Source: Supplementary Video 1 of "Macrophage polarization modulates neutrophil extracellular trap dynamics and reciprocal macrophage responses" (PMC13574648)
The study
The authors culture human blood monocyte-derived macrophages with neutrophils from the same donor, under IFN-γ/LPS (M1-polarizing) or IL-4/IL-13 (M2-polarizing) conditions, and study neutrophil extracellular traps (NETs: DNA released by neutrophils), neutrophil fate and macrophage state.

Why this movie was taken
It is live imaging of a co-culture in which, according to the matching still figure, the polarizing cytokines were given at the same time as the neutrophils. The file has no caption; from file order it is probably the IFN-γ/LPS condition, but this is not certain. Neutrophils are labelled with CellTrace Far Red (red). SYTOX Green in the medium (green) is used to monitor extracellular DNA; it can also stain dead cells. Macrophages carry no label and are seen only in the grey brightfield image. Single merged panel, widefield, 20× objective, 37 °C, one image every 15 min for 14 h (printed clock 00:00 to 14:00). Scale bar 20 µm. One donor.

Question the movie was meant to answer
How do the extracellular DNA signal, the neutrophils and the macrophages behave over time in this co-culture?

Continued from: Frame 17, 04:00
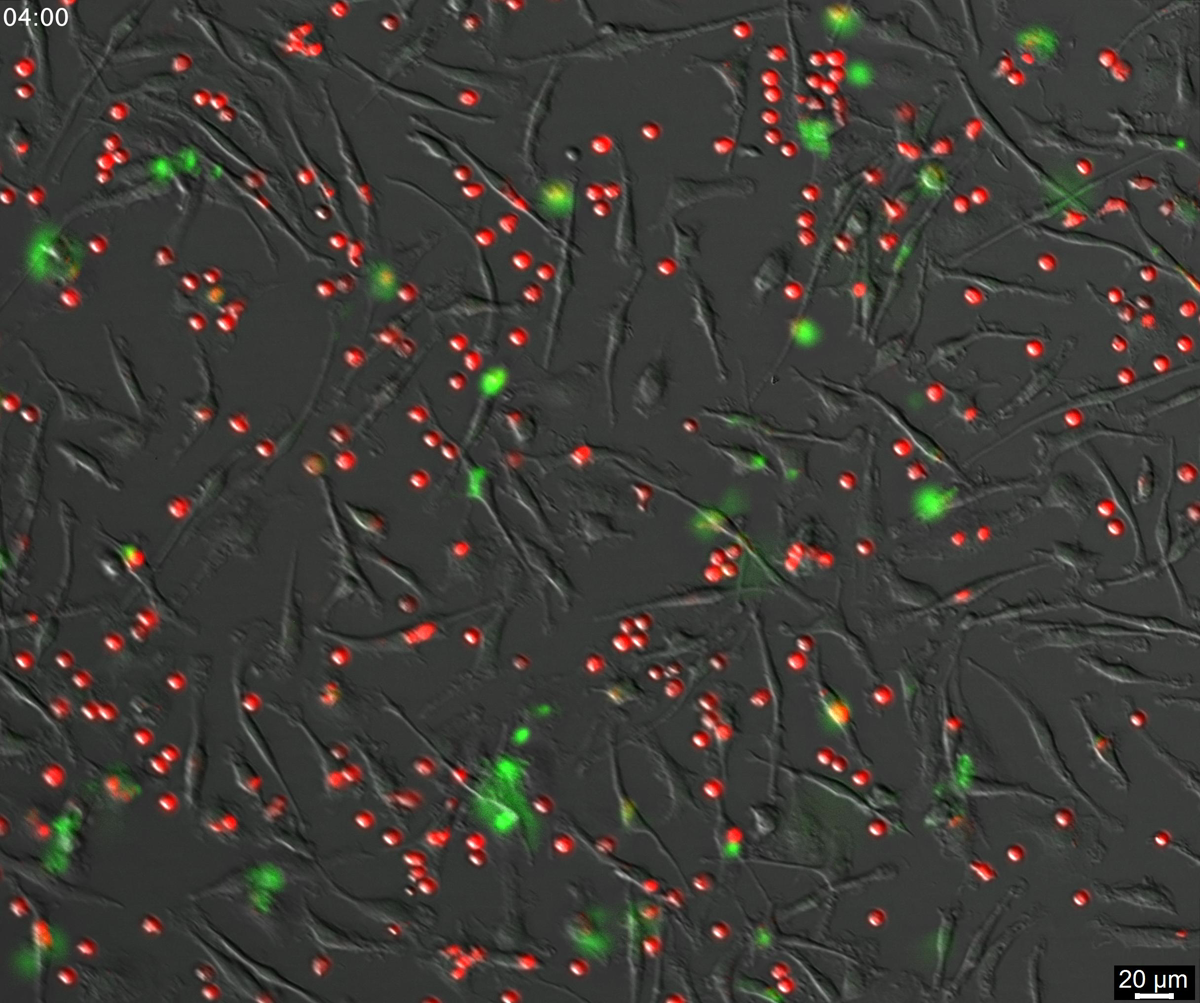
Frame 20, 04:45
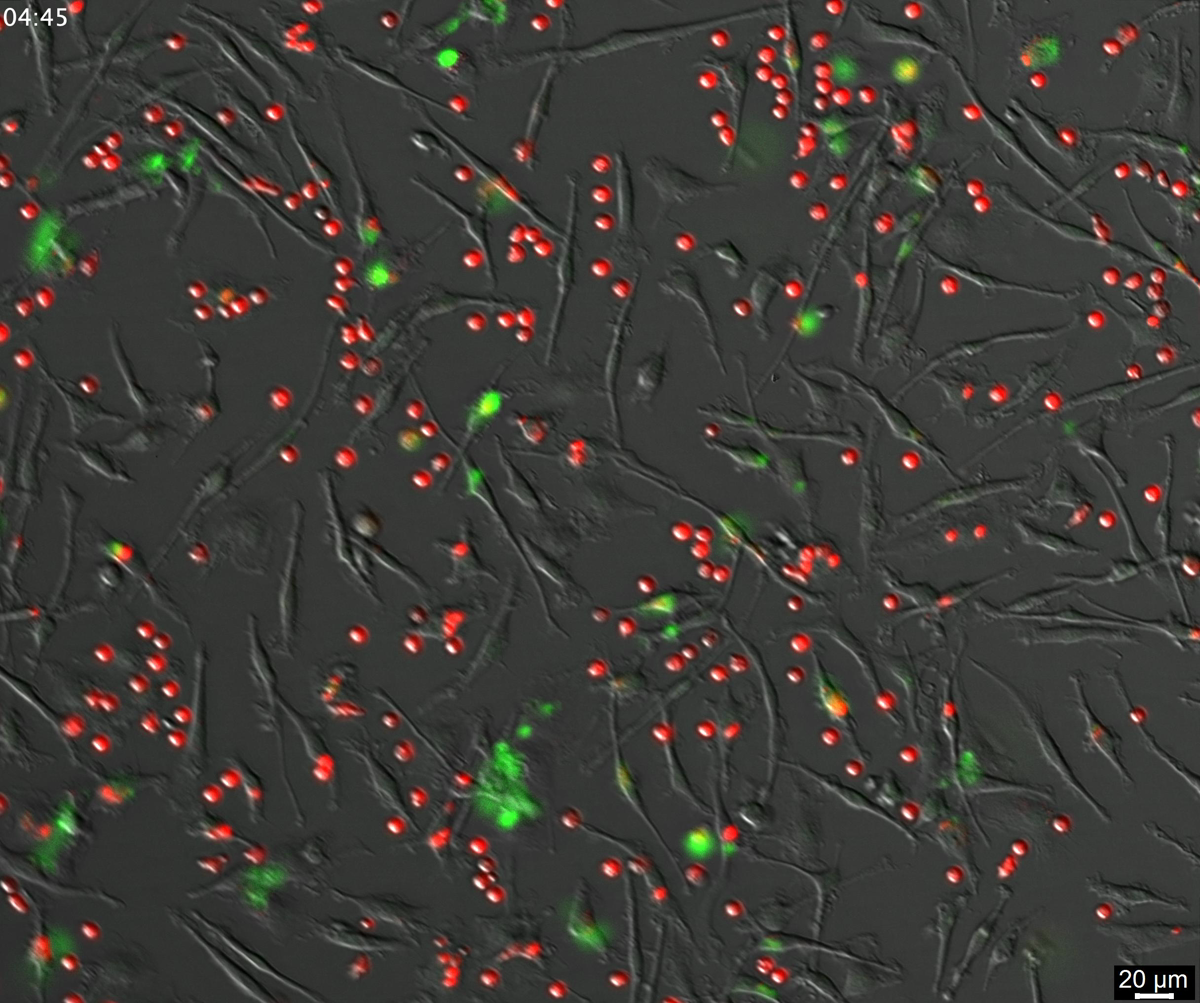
Macrophages keep reshaping attached dead material, while the best engulfment candidate changes form. The curved macrophage held its smooth CellTrace-labelled contents through 04:30. By 04:45 its long outline there has gone, and the labelled bodies lie as a lobed clump about 17 µm away. They have moved as one unit, and a thin, irregular cell margin can be made out beside the clump, so a macrophage that has retracted and flattened around its contents fits best; release of neutrophils that were only adherent is not excluded. They remain SYTOX-negative.

Two SYTOX-positive bodies on other macrophages do change shape. One was compact through 04:30 and now tapers along the macrophage process below it. Another appears at a macrophage tip at 04:30, then becomes a tapered, CellTrace-containing form with a separate small piece. Macrophage traction on dead neutrophils would fit both, though uptake is unproven.

The crossed strands and the veil seen at 04:00 soon disappear, suggesting weak attachment. The largest patch persists. A bright body with both labels appears without a traceable precursor, but most neutrophils still exclude SYTOX.

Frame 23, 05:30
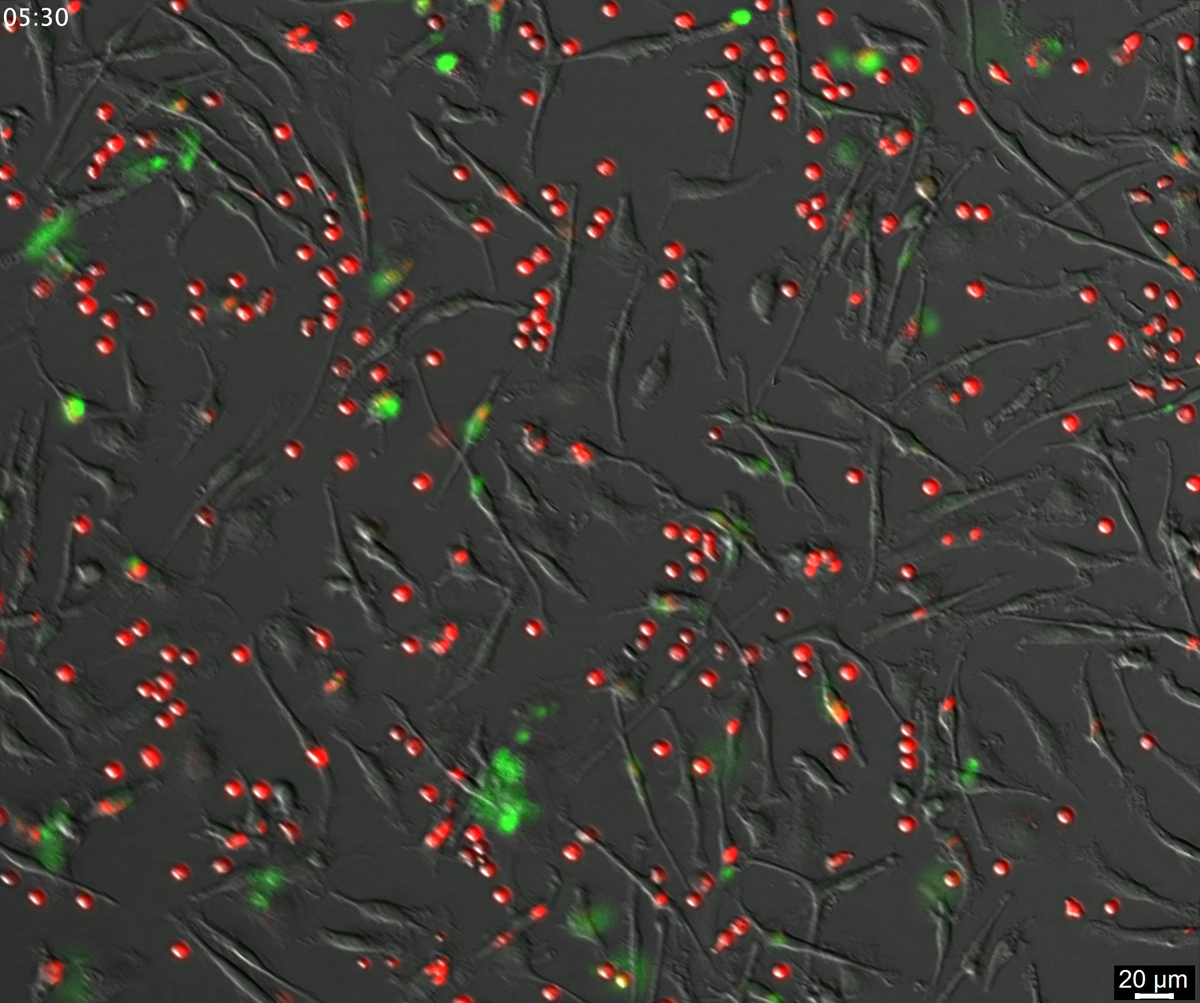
Macrophages now hold some dead neutrophils long enough to reshape them, while other corpses simply float through. On one macrophage, the compact body from 04:45 becomes a dimmer, CellTrace-containing spindle by 05:00 and keeps that form, and the separate piece below stays on the same process. Another tapered, double-labelled body also holds its place on its macrophage while free neutrophils move around it. Uptake, or firm adhesion with traction, would explain both.

New SYTOX signal does not necessarily mean new death. A dim, double-labelled body apparently drifts in, then brightens at a macrophage by 05:15 and stays, probably a dead neutrophil settling into focus, though further leakage is possible. The bright double-labelled body of 04:45 has left by 05:15, suggesting it was floating.

One rod-shaped macrophage shortens, bends and becomes broader and irregular; this is remodelling, not evidence of polarization. The largest DNA patch persists, a second narrows into an oblique band, and most neutrophils still exclude SYTOX.

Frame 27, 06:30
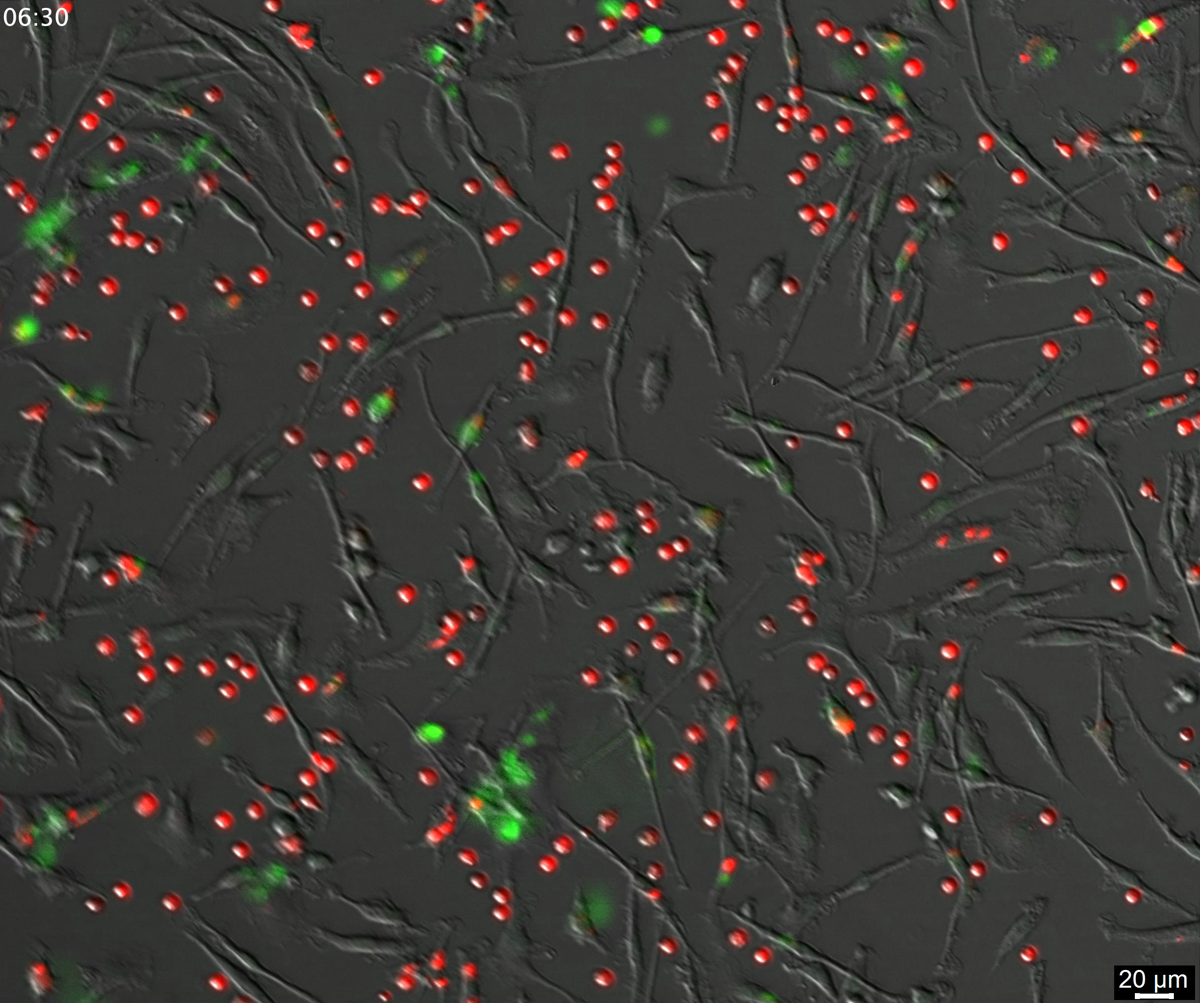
Dead neutrophils held by macrophages are being spread and dimmed, and the field as a whole is losing SYTOX signal: its area is now less than half of that at 02:30, and the brightest deposits have shrunk most. The clearest local case is a compact, double-labelled body at a macrophage tip at 05:30. It flattens by 05:45, becomes irregular by 06:00, and by 06:30 is a fainter streak along the cell. Macrophage traction on loosening chromatin would fit, with or without uptake. The dimming could reflect DNA dilution or early digestion; a shift in focus could lower one body's signal but is unlikely to explain the steady fall across the field.

A second double-labelled body stays beside its macrophage and shrinks from a bright clump to a dimmer, granular oval. The CellTrace-containing spindle and the piece below it have now held the same process for over an hour, so firm capture is better supported than drifting; engulfment is still unproven.

Two bright compact SYTOX bodies appear at 06:30 without a traceable precursor, so they probably floated in. The largest DNA patch persists, showing no clear clearance there, and most neutrophils still exclude SYTOX.

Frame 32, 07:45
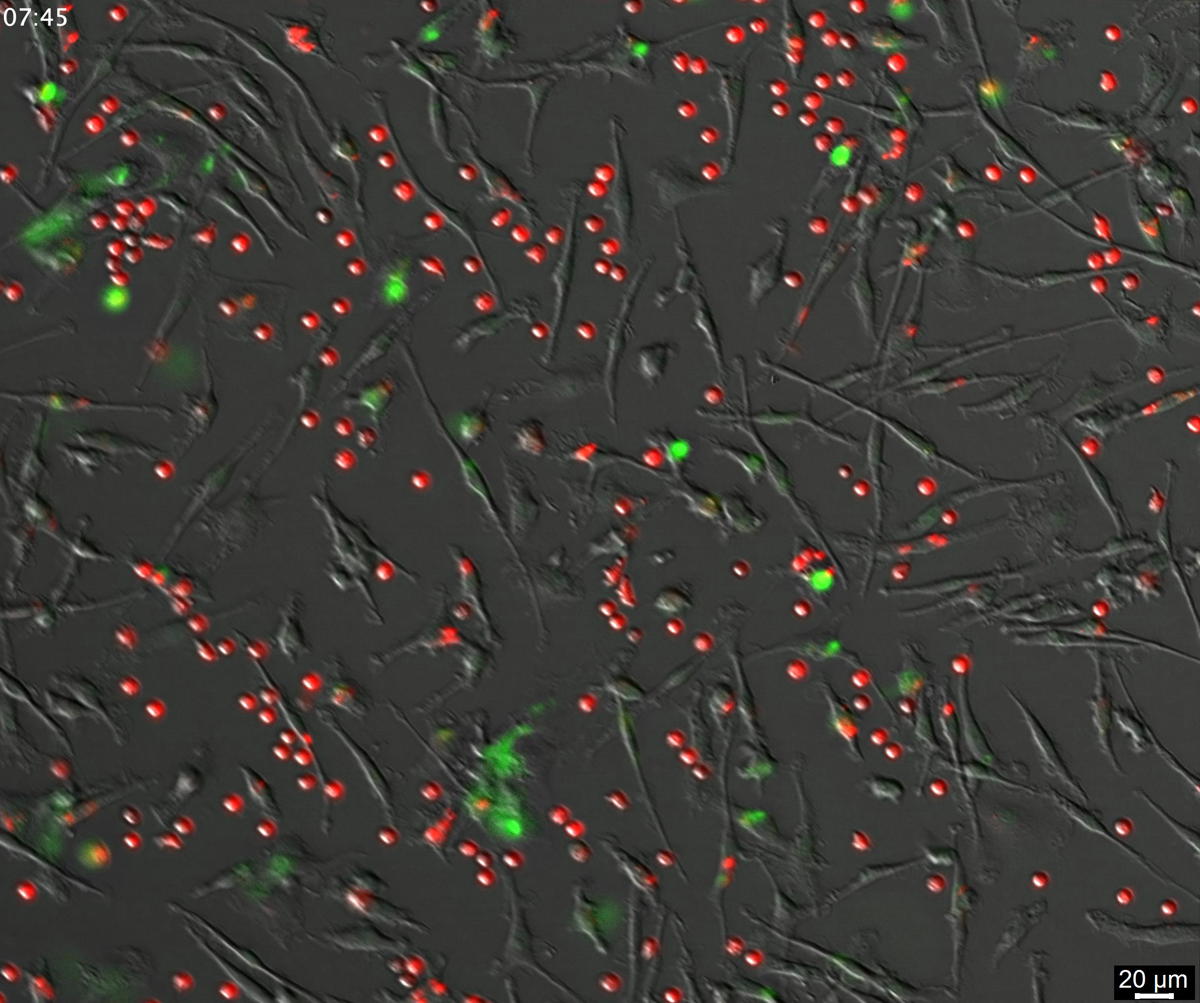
Neutrophils lie within macrophages without ever having stained with SYTOX, which makes quiet uptake more likely. The CellTrace clump once carried by the curved macrophage has stayed together since 04:45. From 07:00 it lies inside the clear outline of a fan-shaped to spindle-shaped macrophage. Other spindle-shaped macrophages now hold small CellTrace fragments. Engulfed, shrinking neutrophils fit both, though cells pressed on top are not excluded.

Elsewhere, floating dead cells account for much of the SYTOX change. A loose body seen at 06:30 stays compact as it moves about 10-30 µm per interval to the edge of a neutrophil group. Another body at 07:15 stays against a neutrophil clump on a macrophage for 30 minutes, probably caught by adhesion. A long-held, fading corpse seems to brighten at 07:45, but a compact body was nearby at 07:15 and 07:30 and probably landed on it, so this is not good evidence of new rupture.

The CellTrace-containing spindle rounds up and dims by 07:15, and the granular oval becomes fainter and irregular. Both keep their places, so uptake with early digestion is plausible, but dye loss, dilution or focus could also dim them. The largest DNA patch persists, and most neutrophils still exclude SYTOX.

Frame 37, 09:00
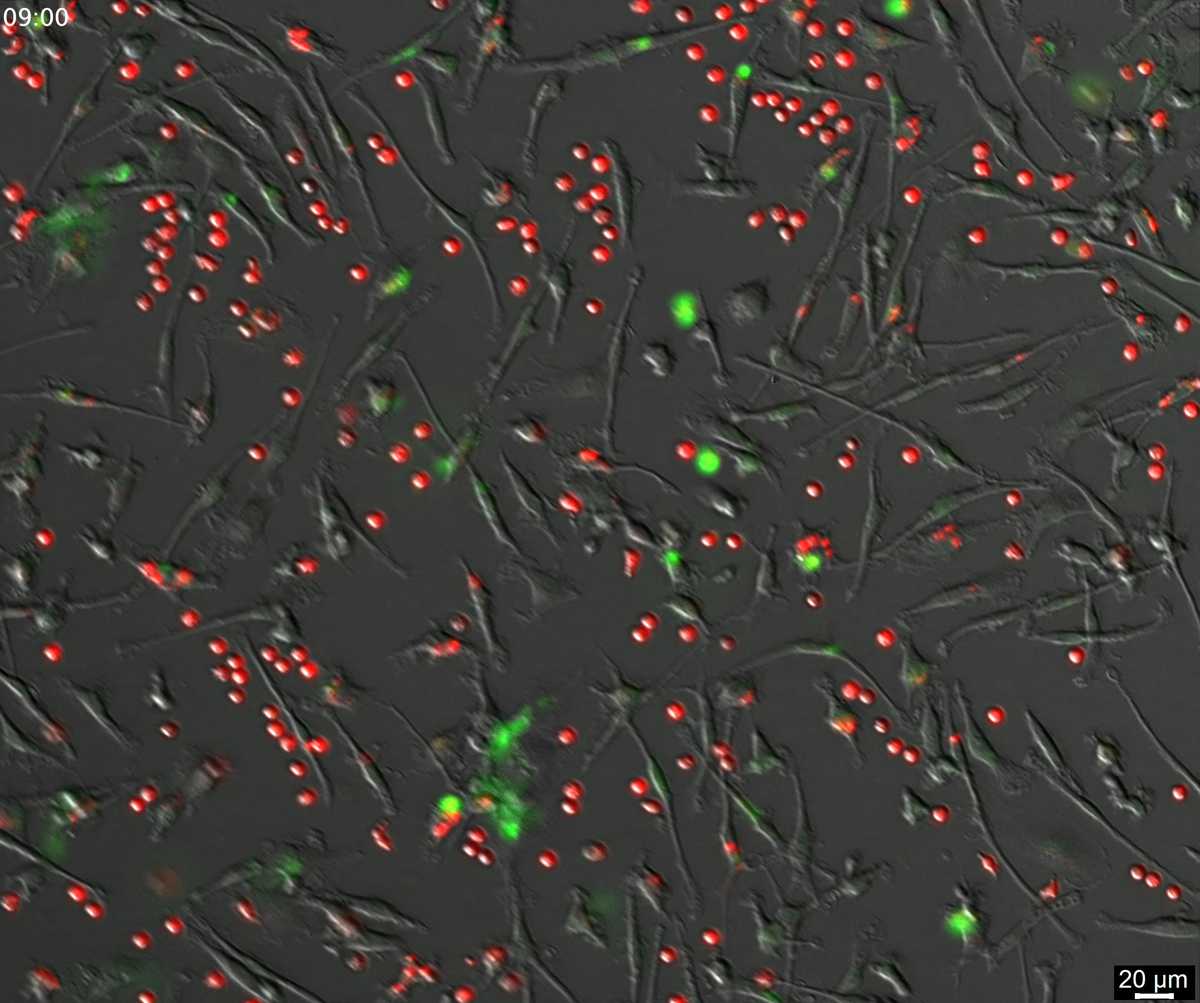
The macrophages keep holding and reshaping dead material, while intact neutrophils still outnumber SYTOX-positive bodies. The SYTOX-negative CellTrace clump still travels inside its spindle-shaped macrophage and keeps its place as the cell bends and shortens, which strengthens the case for uptake. The corpse that brightened at 07:45 elongates by 08:15, then shrinks and dims at the same macrophage, with CellTrace showing again by 09:00. Another dim SYTOX body stretches over crossing processes by 09:00. Both fit traction on sticky, loosened chromatin; digestion is possible but unproven.

The body caught in the neutrophil clump has held there for about 1.75 h and is now smaller and dimmer, while most neighbouring neutrophils still exclude SYTOX, so contact with it has not spread death. The loose corpse beside the other neutrophil group lingers until 08:45 and then leaves, showing only weak attachment.

New bodies appear without traceable precursors at 08:00, 08:15 and 08:45. By 09:00 another lies on the CellTrace clump bordering the largest DNA patch, where a clump member may have died or a corpse landed. The patch, nearly constant until 08:15, has lost about a sixth of its area and thins in the middle as a macrophage reaches its upper edge, which suggests handling rather than proven clearance.

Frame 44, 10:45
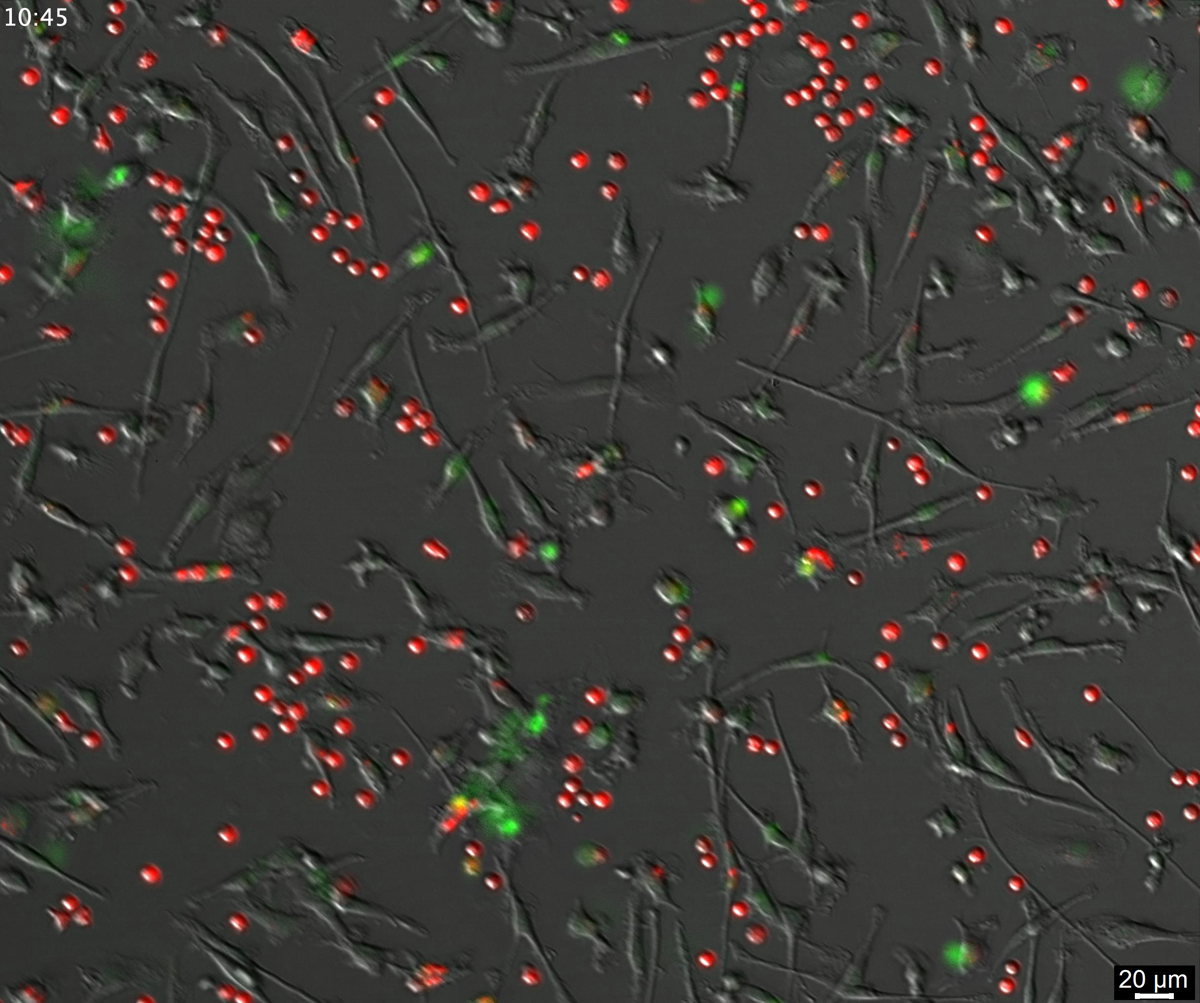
Macrophages now look more likely to be taking up dead cells, and the large DNA deposit has shrunk. Two bright SYTOX bodies lie beside granular, compact cells at 10:00. By 10:15 one signal sits within the outline of a rounded cell, and it is much dimmer by 10:45. Another corpse, bright and round until 09:15, flattens against a similar cell and shrinks to a smaller spot on it. Engulfment with early digestion fits, but a corpse on top, a focus shift or a dying macrophage remains possible.

Elsewhere, a CellTrace clump draws out along a macrophage by 10:30, with a SYTOX spot among the labelled bodies. That spot is what remains of a corpse held on the same macrophage since about 02:00, now far smaller and dimmer, so uptake of the whole group fits better than traction alone.

The body on the clump beside the largest DNA patch stays put but shrinks and loses SYTOX relative to CellTrace, so it seeded no new DNA cloud. The patch loses about a third of its area between 09:00 and 09:45, soon after a macrophage reached it, and then holds steady to 10:45. Removal by macrophages fits, but dilution or detachment would too.

Other SYTOX bodies drift in and keep moving, and most neutrophils still exclude SYTOX.

